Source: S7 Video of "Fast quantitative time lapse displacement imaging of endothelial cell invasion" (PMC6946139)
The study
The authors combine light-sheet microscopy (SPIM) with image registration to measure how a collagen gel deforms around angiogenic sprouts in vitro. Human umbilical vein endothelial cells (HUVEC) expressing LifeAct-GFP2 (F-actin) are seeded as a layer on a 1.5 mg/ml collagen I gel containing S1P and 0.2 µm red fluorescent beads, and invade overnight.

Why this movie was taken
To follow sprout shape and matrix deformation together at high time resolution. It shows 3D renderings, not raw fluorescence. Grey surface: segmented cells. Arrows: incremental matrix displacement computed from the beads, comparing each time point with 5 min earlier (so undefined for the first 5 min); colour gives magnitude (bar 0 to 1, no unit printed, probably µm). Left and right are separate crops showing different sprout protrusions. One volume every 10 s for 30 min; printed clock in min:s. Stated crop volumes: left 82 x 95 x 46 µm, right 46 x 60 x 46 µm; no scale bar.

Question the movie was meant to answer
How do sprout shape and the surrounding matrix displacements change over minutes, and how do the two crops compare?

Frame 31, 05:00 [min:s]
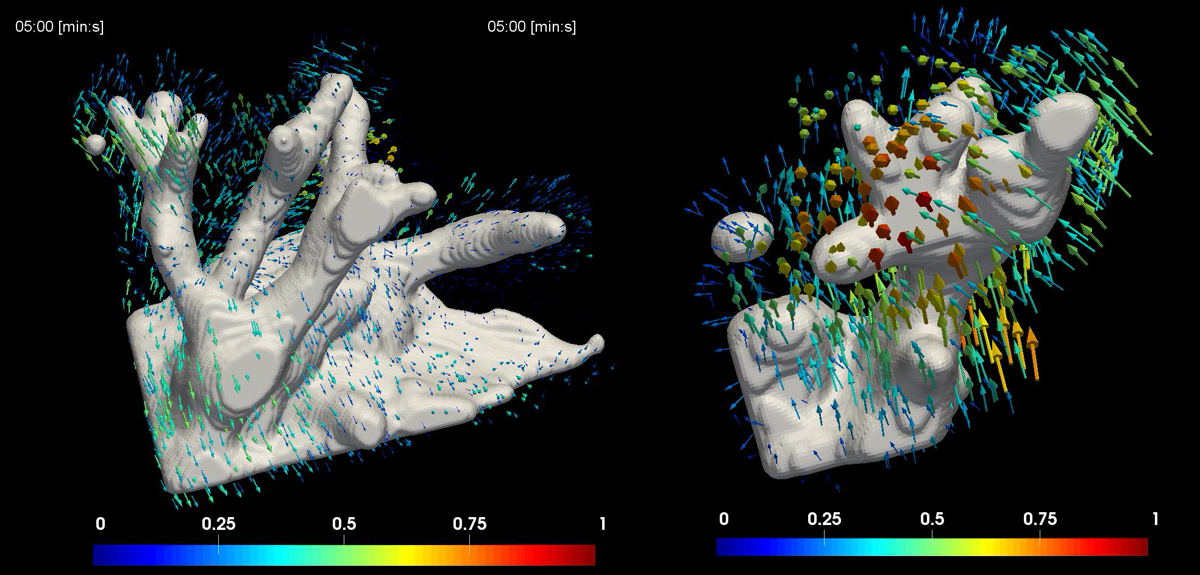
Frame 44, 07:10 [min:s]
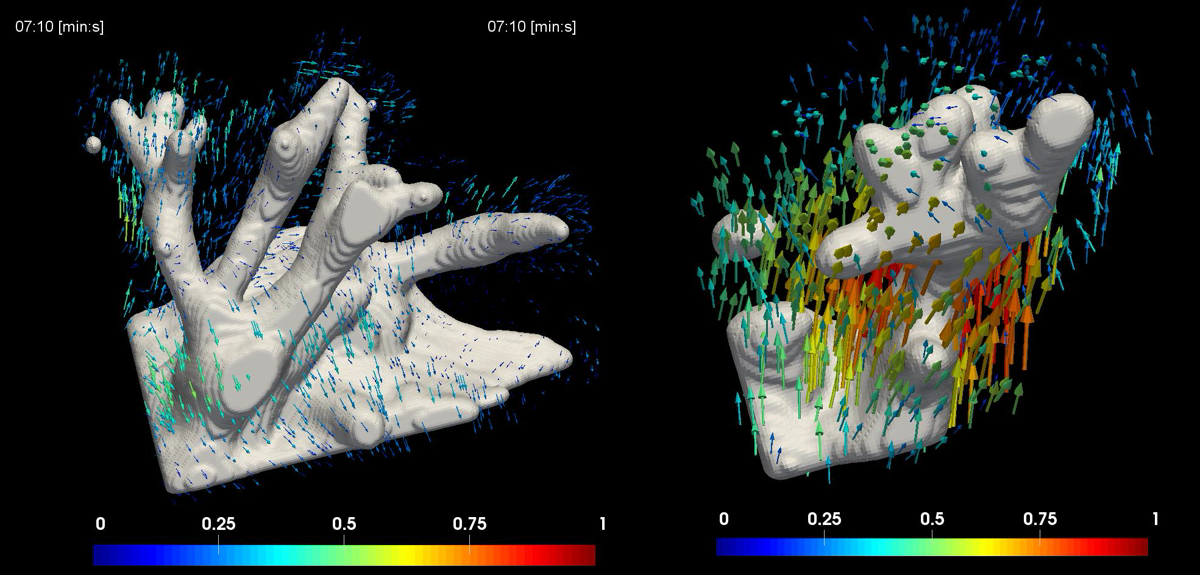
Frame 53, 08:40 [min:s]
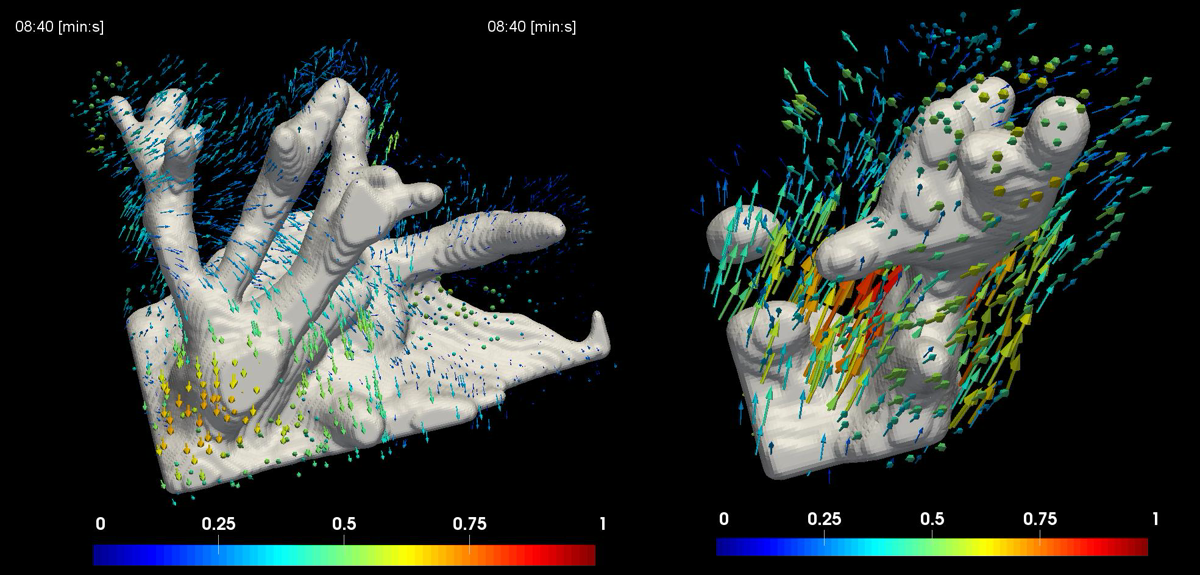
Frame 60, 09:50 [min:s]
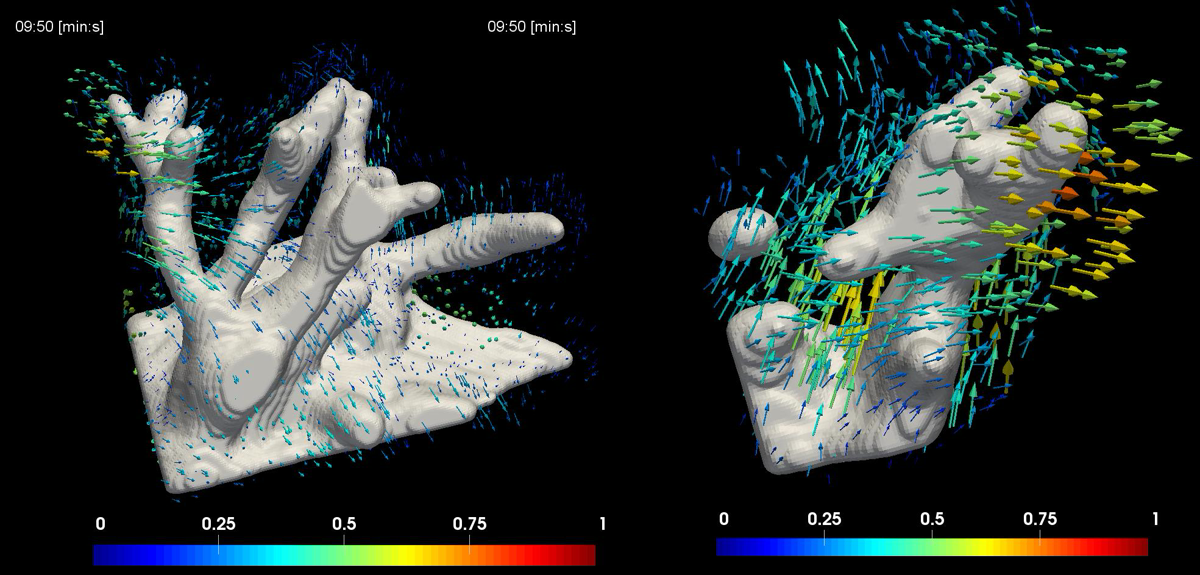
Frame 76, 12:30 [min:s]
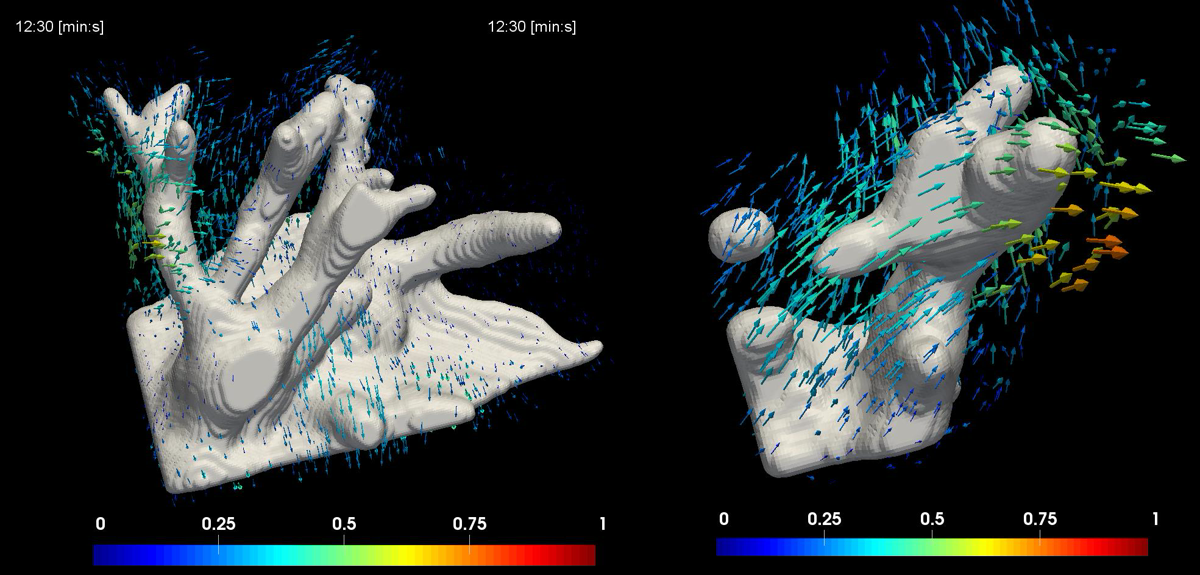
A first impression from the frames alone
The two long matrix episodes each last about one 5-minute comparison window, so the real movements may be brief jerks. In the frames, strong upward displacement builds from 05:00 to about 06:40, then drops from about 09:40 to 11:00-12:30. Strong downward displacement builds mainly between about 18:20-18:40 and 19:30-20:10, then collapses between about 23:40 and 24:30. Each arrow compares two positions 5 min apart, so a quick step followed by a hold would look like a plateau that ends 5 min later. Both episodes roughly fit that form. My inference is that the sprout may load and unload collagen in steps of about a minute (adhesion slip, contractile pulse) rather than pull for minutes. The notes mostly read the plateaus as ongoing pulling or recoil.

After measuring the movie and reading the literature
Gel surges are probably not single brief jerks
Two surges of gel movement beside one sprouting blood-vessel cell look about as long as the 5-minute comparison used to compute them, but the second cannot be one sudden jerk and the first is weakly better described as a gradual movement; a series of small jerks remains untested.

When an endothelial sprout pulls on collagen, does it haul for minutes or tug in jerks? The first reader saw two surges of matrix movement beside one sprout that lasted about as long as the 5-min comparison behind each arrow, and proposed brief tugs. The deciding test, shorter lags on the beads of this sprout, cannot be run from this movie, and I did not fit several steps; so I can speak mainly about single jerks.

Both surges (2 of 2, one sprout) are there. Signed arrows show collagen moving up, peaking near 06:00-07:00, fading to near zero at 11:00, then moving down to about -0.45 at 22:00-23:30. They are not two 5-min plateaus: the first is a peak with a slow decline and an unseen start, the second is 8.3 min wide at half height.

The second surge is not one jerk. Back-to-back 5-min windows are both downward at several offsets, for example -0.30 and -0.43 for those ending 18:30 and 23:30, and one brief step cannot do that. An 8-min ramp fits the lower crop better than a step of up to 1 min (0.065 against 0.135-0.139), and ramps win in 3 of 3 overlapping regions. The first surge prefers a 4-min ramp, but under the arm only barely (0.074 against 0.080-0.083).

Several results go the other way. Edges at 08:50, 15:30-16:40 and 23:50 are quick, though end-on arrows sharpen zero crossings and registration flicker is shared between crops (r = 0.37). A single upward step near 11:00 fits the shorter window nearly as well, with a large offset. The expected 5-min echo is absent, but there are dips at 3.5-4 min, so that test is inconclusive. Step-free and pulsed motion alike give surges of these widths, so width proves nothing either way.

S9, another sprout with beads every 4 s, shows mostly smooth bends and ramps. In 39 of 80 tracked beads, moving and judged outside the cell, the largest 1-min movement was 0.39 of the largest 5-min movement (median; 10-90% 0.30-0.48). An even ramp gives 0.2, a planted 20 s step 0.86. So movement was uneven without being jerk-and-hold. Half-widths were 1.67, 2.07, 3.07 and 2.53 min at lags of 1, 2, 5 and 8 min, a partial dependence on lag; the planted step gave 0.93, 1.93, 4.93 and 7.8. Beads reaching 2 um/min were flagged inside the cell; three followed outside peaked at 0.6-0.9.

The paper already plots the two humps in Fig 3a(i) and defines the lag. The caution about lag is sound; single jerks are unsupported, and small repeated steps are open. What drives the movement is untested.

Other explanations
R1. Single brief jerk then hold. FOR: quick edges. AGAINST: window pairs and fits. About 3% for episode 2, 15% for episode 1, whose start is unseen.
R2. Several small jerks (staircase), about 20-25%. FOR: quick edges; S9 movement is uneven. AGAINST: nothing decisive; not fitted. S9 tracks are mostly smooth bends and ramps, but in another sprout.
R3. Registration or drift-correction shifts make edges. FOR: single-frame bursts at the left crop base (07:00, 08:40, 15:20); frame-to-frame changes correlate between crops (r = 0.37) and between bottom and top of the right crop (r = 0.47). AGAINST: the long episodes are not seen in the left crop. It may explain flicker and perhaps the 23:50 edge.
R4. Duration is generic to lag-5 differencing. Shown by simulation: random motion with velocity smoothing of 0.5-1 min gives median half-widths 5.0-5.5 min, 10-90% range 3.3-9.7. This cuts both ways: neither the 4.5 nor the 8.3 min width separates ramps from briefer pulses.

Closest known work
Nearest: PMC6946139 (source, opened): same sprout and same two humps as unsigned rms; left over here are the sign reversal and the single-step exclusion for episode 2.
PMC4763258 (opened at passages): tip cells in collagen with beads at 15-20 min intervals; 'pull' and 'release', release possibly from bond breakage. Same kind of behaviour, too slow to see jerks.
PMC9098560 (opened at passages): bladder cancer cells in collagen; notes that 10-min lags show several mechanisms at once, the same caution about lag.
PMC7345655 (opened at passages): HUVEC in collagen, 10-min interval, cumulative displacement built from increments.
PMC6411852 (opened at passages): fibroblast forces in Matrigel at 5-min sampling.
PMC2764386, PMC5668372: search abstracts only.

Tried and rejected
First arrow-sign detector failed on obviously upward frames; an axial version gave single-frame flips; both were replaced by a space-time vote. Echo test and deconvolution are withdrawn as support (see best explanation). Tracking the cell surface as a lag-free clock was considered, not done: arrows cover it after 05:00. S9 tracks are 2D, include a shared slow movement of about 1 um in far beads that I did not remove, and were smoothed over 20 s.

